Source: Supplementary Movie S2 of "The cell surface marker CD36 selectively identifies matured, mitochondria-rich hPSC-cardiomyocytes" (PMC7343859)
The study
The authors differentiate human pluripotent stem cells into cardiomyocytes, sort the live cells by how much CD36 (a fatty acid translocase) is on their surface, and compare the CD36-high and CD36-low groups in structure, electrical activity, calcium handling, metabolism and drug response.

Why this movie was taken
It shows calcium signals in cultured CD36-low cardiomyocytes; Movie S1 is the CD36-high counterpart. The calcium measurements in the text are on H7 human embryonic stem cell-derived cardiomyocytes, so these are probably H7-derived, but the caption does not say. One panel, green fluorescence on black, presumably a cytosolic calcium indicator that is brighter when calcium rises; the dye is not named in the text available. The file has 75 frames of 128 by 128 pixels. Frame interval, total time, and whether the cells were paced or beating spontaneously are not given here. A white scale bar is at lower right, length not stated.

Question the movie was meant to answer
Do CD36-low cells show calcium transients, and if so how often, how large, and in which cells?

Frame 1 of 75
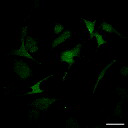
These are sparsely plated human stem cell-derived cardiomyocytes sorted for low surface CD36, the translocase that helps bring in long-chain fatty acids. In cardiomyocytes generally, an action potential opens L-type calcium channels, the entering calcium triggers ryanodine receptors to release more from the sarcoplasmic reticulum, and calcium binding to troponin drives contraction; SERCA and the sodium-calcium exchanger then clear it. Immature stem cell-derived cells often fire spontaneously, relying more on entry across the membrane and less on a sparse reticulum. The movie asks whether CD36-low cells run this cycle, how often and how strongly.

Around a dozen cells hold indicator, and they vary in form: compact and rounded, spindle-like, or angular with thin processes. None shows the aligned rod shape of adult ventricular muscle, which fits immaturity, though shape alone cannot prove it. Most are isolated, so they would probably have to fire independently; the two angular cells that appear to touch could be coupled through gap junctions.

Signal is moderate in the angular cells and the central cell, and weak in the flatter ones. That could reflect calcium, but equally dye loading or cell thickness, so one frame cannot separate rest from a transient. This is the reference for each cell's later changes.

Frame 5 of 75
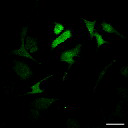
Two groups of CD36-low cells fire calcium transients at different times. The two angular cells and their tailed neighbour brighten together in frame 2. The upper angular cell and the bridge between the pair peak at once and then fall, while the lower angular cell and the tailed cell's body keep filling until frame 3. By frame 5 the upper cell is near its starting level, but the lower one is only about a third of the way above rest and still clearing. Filling is quicker than emptying, as expected when channels open quickly and pumps and exchangers clear calcium more slowly, and the lower cell probably clears more slowly than its partner. By frame 5 the compact round cell and its elongated neighbour have lit up, apart from a dimmer off-centre patch in the compact cell.

The thin spindle cell only fades, probably the tail of a transient begun before recording; the central and flatter cells stay near baseline.

Separate timing argues against one pacing stimulus capturing every cell and favours local spontaneous firing. The cells are less isolated than they first looked: the tailed cell shows a thin process toward the angular pair as it fires, so gap-junction coupling is plausible, though untested.

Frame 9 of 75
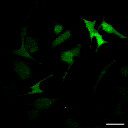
The angular pair and their tailed neighbour fire a second calcium transient together, about six frames after their first, so these CD36-low cells cycle repeatedly. They rest near baseline through frame 7, brighten in frame 8 and are brighter still in frame 9. The upper angular cell, the bridge and the tailed cell's tail are already about 70% of the way up in frame 8, while the lower angular cell and the tailed cell's body are only about a third of the way and do most of their filling by frame 9. The same three cells firing together again strengthens the case for gap-junction coupling, or a shared trigger; their thin processes reappear probably because calcium rises inside them too.

Meanwhile the compact round cell peaks at frame 6 and its elongated neighbour recovers sooner, both approaching baseline by frame 9, so they probably differ in how fast SERCA and the sodium-calcium exchanger clear calcium. The central and flatter cells show no clear transient.

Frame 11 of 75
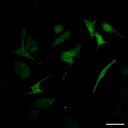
The spindle cell now fires a calcium transient of its own, so a third rhythm runs among these CD36-low cells. It is barely visible in frame 9, lights from tip to tip by frame 10 and fills further in frame 11. No wave front shows along it, which fits an action potential opening calcium channels over the whole membrane, although a wave faster than one frame would be missed. This supports reading its early fade as the end of a previous transient, and puts its firings at least nine frames apart, longer than the angular trio's cycle. It fired before the trio in the first round and after it now, so the two probably have independent pacemakers.

The trio is clearing calcium: all three cells drop in frame 10 and further in frame 11. The lower angular cell again stays highest, so its slower recovery repeats from beat to beat. The compact cell and its elongated neighbour settle toward baseline, and the central and flatter cells show no clear transient.

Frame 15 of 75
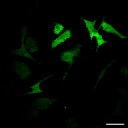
Two CD36-low groups with different rhythms now fire calcium transients in the same frame. The angular trio repeats seven frames after its second transient, so its pacing is fairly regular; the compact cell and its elongated neighbour fire again ten frames after their first. The groups were offset in the first round, so this coincidence probably reflects two unequal cycles drifting into step rather than a common stimulus. All five cells are near rest in frame 14 and bright in frame 15, so calcium entry and any reticulum release finish much of the rise within one interval.

The compact cell brightens around a dimmer, off-centre patch that was also there at its first onset. The patch may be a nucleus filling late, as nuclear calcium does in human stem cell-derived ventricular cells (PMC6466844); calcium entering at the membrane before spreading inward, or uneven dye, could look similar.

Meanwhile the spindle cell clears its calcium progressively, nearing baseline by frame 15, and the central and flatter cells stay quiet, so whatever triggered these five did not capture every cell.

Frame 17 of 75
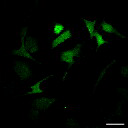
The compact CD36-low cell fills completely and then begins to empty, with its off-centre patch the last part to do each. The patch that lagged in frame 15 has caught up by frame 16, when the whole cell peaks; by frame 17 the edge has lost almost half its rise while the patch has lost little. Uneven dye alone is therefore less likely, since a fixed pattern would persist. A compartment that both fills and empties late suits a nucleus exchanging calcium through its pores, although slow spread between the membrane and deeper cytoplasm could give the same order; without a nuclear marker the two cannot be separated.

Its elongated neighbour is on its peak through frame 16 and drops in frame 17, further than the compact cell does, repeating the first round's faster recovery, so the difference between them probably reflects lasting differences in calcium handling.

In the trio, the upper angular and tailed cells drop steadily, while the lower angular cell lags for a third beat. The spindle cell is nearly at baseline, and the central and flatter cells remain quiet.

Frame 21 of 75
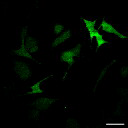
The angular trio fires a fourth calcium transient while the compact cell and its elongated neighbour stay silent, which supports the reading that their shared firing in frame 15 was two unequal cycles crossing by chance. The trio clears calcium to near baseline by frame 20, then all three cells brighten together in frame 21. Their onsets at about frames 2, 8, 15 and 21 give a steady six- to seven-frame cycle, so this group probably follows one pacemaker cell or shared trigger.

The signal is strongest in the bridge joining the angular pair, followed by the lower cell. Thin cytoplasm there has much membrane for its volume, so entry could raise calcium faster, though position does not show where the beat began and brightness does not rank calcium between cells. The tailed cell's thin process toward the pair lights again, keeping coupling plausible.

The compact cell and its neighbour decline to near baseline by frame 21, and the spindle, central and flatter cells show no clear transient.

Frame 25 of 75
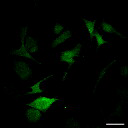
A previously silent pair of CD36-low cells now fires a calcium transient: the broad, lens-shaped cell and the rounded cell beside it stay dim through frame 24, then both brighten across their bodies in frame 25, the rounded cell less strongly so far. Firing together suggests gap-junction coupling or a shared trigger. The spiky cell next to them does not respond, so whatever excites the pair is local. These two had looked quiet like the other flat cells, but they are excitable with a long cycle, having rested at least 24 frames against the trio's six or seven. Their dimness probably reflected low resting calcium, not a lack of dye.

The trio's fourth transient passes its peak in frame 22, when the upper cell, bridge and tail are already falling while the lower angular cell and the tailed cell's body are only then at their highest; all clear calcium from frame 23. The bridge dims sooner than the lower cell's body, perhaps because its large membrane area speeds extrusion. The compact cell and its neighbour have not yet fired again, and the spindle cell has now been without a new transient for about fifteen frames.

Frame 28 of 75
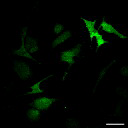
The angular trio fires its fifth calcium transient on schedule, dimming through frame 27 and brightening together in frame 28, seven frames after the last onset. The signal is again strongest in the lower angular cell and bridge, so that pattern repeats from beat to beat.

The lens-shaped cell and its rounded partner, meanwhile, run the same excitation with a small lag. Both peak in frame 26, but the lens-shaped cell had made most of its rise in the first frame and the rounded cell only about half. On the way down the lens-shaped cell has lost roughly two thirds of its rise by frame 28, the rounded cell somewhat less. Both lose signal from tips or edges first while part of the body stays brighter in frame 28. Thin cytoplasm probably extrudes calcium faster, or the nucleus empties late; contraction could also contribute.

The compact cell and its neighbour stay silent thirteen frames after their last onset, beyond their first ten-frame interval, so their pacing is less regular than the trio's. The spindle cell remains at rest.

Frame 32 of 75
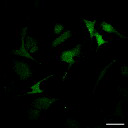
The angular trio breaks its steady rhythm by firing an extra calcium transient before the previous one has cleared. All three cells dim in frame 29, brighten again in frame 30, then decline through frame 32. The lens-shaped cell and its rounded partner keep fading in frame 30, so this is not an illumination flicker. An onset only two frames after the last suggests a premature beat, perhaps from an afterdepolarization reopening calcium channels or calcium spontaneously released from the reticulum; without voltage these cannot be separated. All three cells share it, which strengthens the case for coupling, and the bridge again brightens at onset and dims early.

The lens-shaped cell and its partner approach baseline by frames 31 to 32, about six frames after onset. The compact cell and its neighbour have not fired for seventeen frames, but both show a faint, slow swell that crests around frame 30, in the compact cell only about a twentieth of its full transient. That could be slow calcium entry or a small release that failed to trigger a beat. The spindle cell has been at rest since its transient about twenty-two frames ago.

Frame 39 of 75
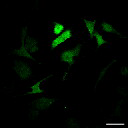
The trio's extra beat may have reset its pacemaker. Had the original rhythm continued, these CD36-low cells should have fired at about frames 34 to 35, but calcium keeps falling to rest through then. All three fire in frame 36, six frames after the premature onset, then dim through frame 39. The early excitation could therefore have reached the site that sets the rhythm and restarted its cycle, as stimuli can shift the pacing of human stem cell-derived heart cells (PMC12900431). The delay beyond the expected beat is only one or two frames, so one event is weak evidence. The lower angular cell and bridge again brighten most.

The compact cell and its elongated neighbour end a long silence, rising partway in frame 38 and strongly in frame 39. Their second interval is about twenty-three frames, against ten before, so excitability persists but pacing is irregular. They still start together, favouring coupling or a shared trigger; the partial first frame probably means the beat began late in that frame.

The lens-shaped pair rests, and the spindle cell has shown no new transient for about twenty-nine frames.

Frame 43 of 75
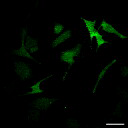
The spindle cell ends a silence of about thirty-three frames, so it is still excitable but paces irregularly. It stays near baseline through frame 42, then calcium rises from tip to tip in frame 43. Its first interval, judged from how far the early fade had gone, was probably only about fourteen frames; the compact cell's intervals varied as widely, so pauses are not peculiar to one cell. The angular trio fires in the same frame, but the spindle fired out of step with it around frame 10, so this is probably coincidence.

The trio's new onset comes seven frames after the last, so its usual cycle runs on after the premature beat. The tailed cell's process toward the pair and the bridge light again.

The compact cell peaks at frame 40 and then clears calcium, while its elongated neighbour is already falling by then. The same lag in a third round supports lasting differences in calcium handling. The lens-shaped pair and central cell show no clear transient.

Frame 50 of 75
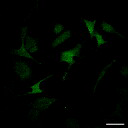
The angular trio fires a second premature beat, again before the previous transient has cleared. All three cells dim through frame 45, then jump back up in frame 46, three frames after the onset at frame 43; the bridge, the tail and the thin process relight with them, and the signal then falls smoothly to near baseline by frame 50. The spindle cell keeps declining in frame 46, so this is not a change in illumination. All three cells share this doublet, as they did the first, which fits coupled excitation. An afterdepolarization or a spontaneous reticulum release could start it. The group has not fired again by frame 50, seven frames after frame 43 but only four after the extra beat.

The spindle cell keeps filling until frames 44 to 45, then declines steadily to near baseline by frame 50, with its middle outlasting its thin ends. This probably reflects faster extrusion where membrane area is large for the volume.

The compact cell finishes clearing. The lens-shaped pair has now rested about twenty-five frames since its onset, and the central and spiky cells still show no clear transient.

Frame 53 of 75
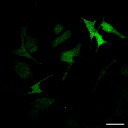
The angular trio fires again, and its timing supports a reset by the second premature beat. All three cells are near baseline in frame 51 and brighten together in frame 52, nine frames after the onset at frame 43 but six after the extra beat at frame 46. That is the group's usual cycle counted from the extra beat, the same six frames that followed the extra beat at frame 30, so the early excitation probably restarts the pacemaker. The delay here, two or three frames beyond the expected beat, is clearer than the first time.

Within each cell, calcium appears first where membrane is plentiful for the volume. In frame 52 the bridge is brightest, and the tailed cell's edges, tail and fine process toward the pair outshine its centre. By frame 53 that centre and the lower angular cell's body have filled while the bridge no longer leads. This fits entry at the surface followed by inward spread, although late filling of the nucleus would look similar.

The spindle cell fades to near baseline, and the other cells show no new transient.

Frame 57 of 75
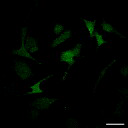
The angular trio clears this transient in one smooth run, with each cell losing calcium from frame 54 through frame 57 and no rebound. This gives a useful comparison with the doublet at frames 43 and 46. Four frames after the onset at frame 52, the same cells are well into recovery, whereas four frames after frame 43 the lower cell was still bright because the extra beat had refilled it. Calcium extrusion in these CD36-low cells is therefore not persistently slow; the earlier prolonged signal came from the added beat.

The tailed cell reverses the order of its rise: in frame 54 its tail and edges have dimmed while a rounded core stays bright, and the core fades over the next frames. A compartment that fills and empties late is probably the nucleus, although slow exchange with the deep cytoplasm would look similar. The lower angular cell again lags at first, but by frame 57 is close to its upper partner.

The compact, spindle and lens-shaped groups stay at rest, and the central and spiky cells show no clear transient.

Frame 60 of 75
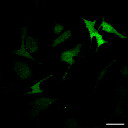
The angular trio fires its next calcium transient on schedule: all three cells are near baseline in frame 58, rise partway in frame 59 and are bright in frame 60. The onset comes seven frames after the one at frame 52, and the transient between them was smooth. A single clean transient followed by the usual interval fits the idea that the pacemaker shifts only when an extra beat intervenes, and it argues against lasting slowing of this group.

The tailed cell again fills from its thin parts inward. In frame 59 its ends and tail outshine the rounded centre, which catches up by frame 60, so the order repeats from beat to beat; surface entry and a late-filling nucleus would both fit. Its process toward the pair lights again. The lower angular cell and bridge once more reach the highest signal.

The compact, spindle and lens-shaped groups remain at rest, the last about thirty-five frames after its only observed onset, so firing rates differ widely among these CD36-low cells.

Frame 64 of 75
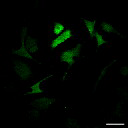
The compact CD36-low cell and its elongated neighbour fire a fourth calcium transient together, both dim through frame 63 and bright in frame 64. Their intervals now run about ten, twenty-three and twenty-six frames, so the first pair of beats came unusually close together. Their pacing is slow and variable, perhaps because their pacemaker currents only just bring the membrane to threshold. Four shared onsets strengthen the case for coupling or a common trigger, although no contact is resolved across the gap between them. The central cell nearby stays unchanged, so the excitation does not reach it or it cannot respond.

The compact cell again rises around the same dimmer, off-centre patch seen at all three earlier onsets. A patch that keeps its place from beat to beat points to a fixed compartment, probably the nucleus, more than to calcium simply spreading in from every edge, though no marker confirms it.

The angular trio clears calcium smoothly from frame 61. The bridge dims early and the lower cell lags at first, nearing its upper partner by frame 64; no extra beat interrupts this transient.

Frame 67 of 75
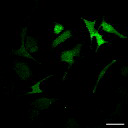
The spindle cell fires its third observed calcium transient, faint through frame 66 and lit from tip to tip in frame 67, about twenty-four frames after its last. Its pacing is therefore slow and variable, like the compact cell's. All three spindle onsets fall zero to two frames after a trio onset, so my "coincidence" at frame 43 deserves some doubt. However, the lag varies, most trio beats leave the spindle silent and no contact is visible, so chance remains plausible.

The angular trio keeps its cycle after another clean transient: near baseline in frame 65, it rises in frame 66, seven frames after its last onset, and fills further in frame 67. The bridge and the tailed cell's thin parts again lead, while the lower angular cell's body and the tailed cell's centre catch up.

The compact cell's core fills by frames 65 to 66, then its edge dims first in frame 67. Its elongated neighbour falls from frame 65 onward, so this recovery difference has now recurred in all four rounds.

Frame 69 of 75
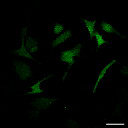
The spindle cell is still loading calcium in frame 68 while the angular trio has switched to clearing it, so each follows its own transient even though their onsets were only a frame apart. The spindle cell gains signal along its whole length in frame 68, where it peaks, and has begun a slight decline in its middle and upper part by frame 69. Its middle, which trailed the upper tip at frame 67, has caught up. It also needed a second frame to fill at frames 10 to 11 and again at frames 43 to 45, so a rise spread over two or three frames is usual for this cell, and its decline is the slower phase.

In the trio, the bridge dims sharply by frame 68 while the lower angular cell's body stays bright, lagging its upper partner again. The tailed cell loses signal from its process and tail before its rounded core, repeating the late-emptying centre seen at frame 54. No rebound interrupts this decline so far.

The compact cell falls toward baseline, its elongated neighbour is nearly there, and the lens-shaped, central and spiky cells show no clear transient.

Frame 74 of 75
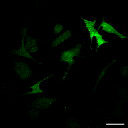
The angular trio fires another calcium transient, so the fastest CD36-low group is still cycling as the movie nears its end. Calcium falls smoothly to near baseline by frame 73, then all three cells are bright in frame 74, eight frames after the last onset. The bridge and lower angular cell again reach the highest signal, and the tailed cell's process toward the pair lights, so the early pattern has persisted without obvious weakening.

The spindle cell goes on clearing its calcium from frame 70 onward, its middle outlasting its thin ends, and does not fire with the trio. That fits independent pacing, although a cell just finishing a transient may still be hard to excite.

Rates therefore differ widely: thirteen trio onsets, two of them premature, against four in the compact pair, three in the spindle cell and one in the lens-shaped pair. The central and spiky cells have shown no clear transient, despite holding indicator.

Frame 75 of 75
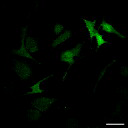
The angular trio passes its peak and begins to clear calcium as the movie ends, in its usual order. The bridge and upper cell dim first while the lower angular cell stays bright, and the tailed cell's tail and edges fade around a core that remains bright. This late-emptying centre still fits either a nucleus or slow exchange with deep cytoplasm. The repeated order suggests that these differences in calcium handling are lasting ones. The lens-shaped cell and its rounded partner brighten slightly together in this last frame, the partner to about twice its resting level and well beyond its resting fluctuation. That is probably the foot of their second transient, fifty frames after the first, but the movie stops before it can be confirmed.

So CD36-low cells do generate repeated calcium transients, with frequency and size varying by cell group. The differing rhythms argue for spontaneous local pacing over uniform capture by a stimulus. Transient sizes cannot be ranked by brightness alone, because dye loading and thickness differ. Without a frame interval, and from a single field of cells, these rhythms cannot become beats per minute or be attributed to low CD36.

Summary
These CD36-low cardiomyocytes run repeated calcium cycles in small local groups. In cardiomyocytes generally, excitation opens calcium channels, the reticulum may add more calcium, and SERCA and the sodium-calcium exchanger then clear it. Related human stem cell-derived cardiomyocytes need both L-type entry and store release for their spontaneous transients (PMC3069979). Here the signal rises within one to three frames and recovers more slowly.

The angular pair and tailed neighbour fire together at about frames 2, 8, 15, 21, 28, 30, 36, 43, 46, 52, 59, 66 and 74. Their usual interval is six to eight frames; the beats at 30 and 46 are premature, and each is followed six frames later by the next. The compact cell and its elongated neighbour fire at about frames 5, 15, 38 and 64; the spindle cell at about 10, 43 and 67, after an early fade. The lens-shaped cell and its rounded partner fire clearly once, at 25, and probably begin again in the last frame. The central and spiky cells show no clear transient. Shared timing within groups suggests coupling or a common trigger, while differing rhythms suggest separate pacemakers.

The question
The movie partly answers it. CD36-low cells do show transients, and which cells respond is clear: the trio in frame 60, the compact pair in frames 17 and 39, the spindle cell in frames 43 and 67, and the lens-shaped pair in frame 25. Relative frequency is also clear, thirteen trio beats against four, three and one, but beats per minute cannot be given without the frame interval.

Size is only partly answered. Each responding cell rises well above its own resting signal, but dye loading and thickness prevent ranking calcium between cells, and the compact cell reaches the top of the display range at its peaks, so its size is a lower limit. Spontaneous beating is likely, though not stated. In Movie S1 two CD36-high cells fire clearly, one every fourteen to fifteen frames with a plateau of about five or six frames, the other twice, some 46 frames apart. One field each and unstated frame intervals cannot establish a difference due to CD36.

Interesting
First, the trio fires two premature beats, at frames 30 and 46, and both times the next onset comes six frames later, as if the early excitation reset the pacemaker. An afterdepolarization or spontaneous reticulum release could cause them. I am confident of the beats, moderately of the reset: the shift is clear after 46 but only one or two frames after 30. Simultaneous voltage and calcium imaging, with ryanodine receptor block and timed extra stimuli, would test this.

Second, thin regions and edges often fill first and dim first while one part of the cell lags, as in the compact cell at frames 15 to 17 and the tailed cell at frames 52 to 54. In the compact cell the late part is the same off-centre patch at all four onsets, which favours a nucleus, known to follow the cytosol slowly in human stem cell-derived ventricular cells (PMC6466844), over simple inward spread without T-tubules. The order is fairly secure, the cause uncertain; fast line scans with nuclear and membrane markers would separate them.

Third, the compact pair starts together without resolved contact, yet the elongated cell recovers sooner in all four rounds. Coupled excitation with different clearance is plausible. Gap-junction block, dye transfer, and SERCA or exchanger inhibition would test it.

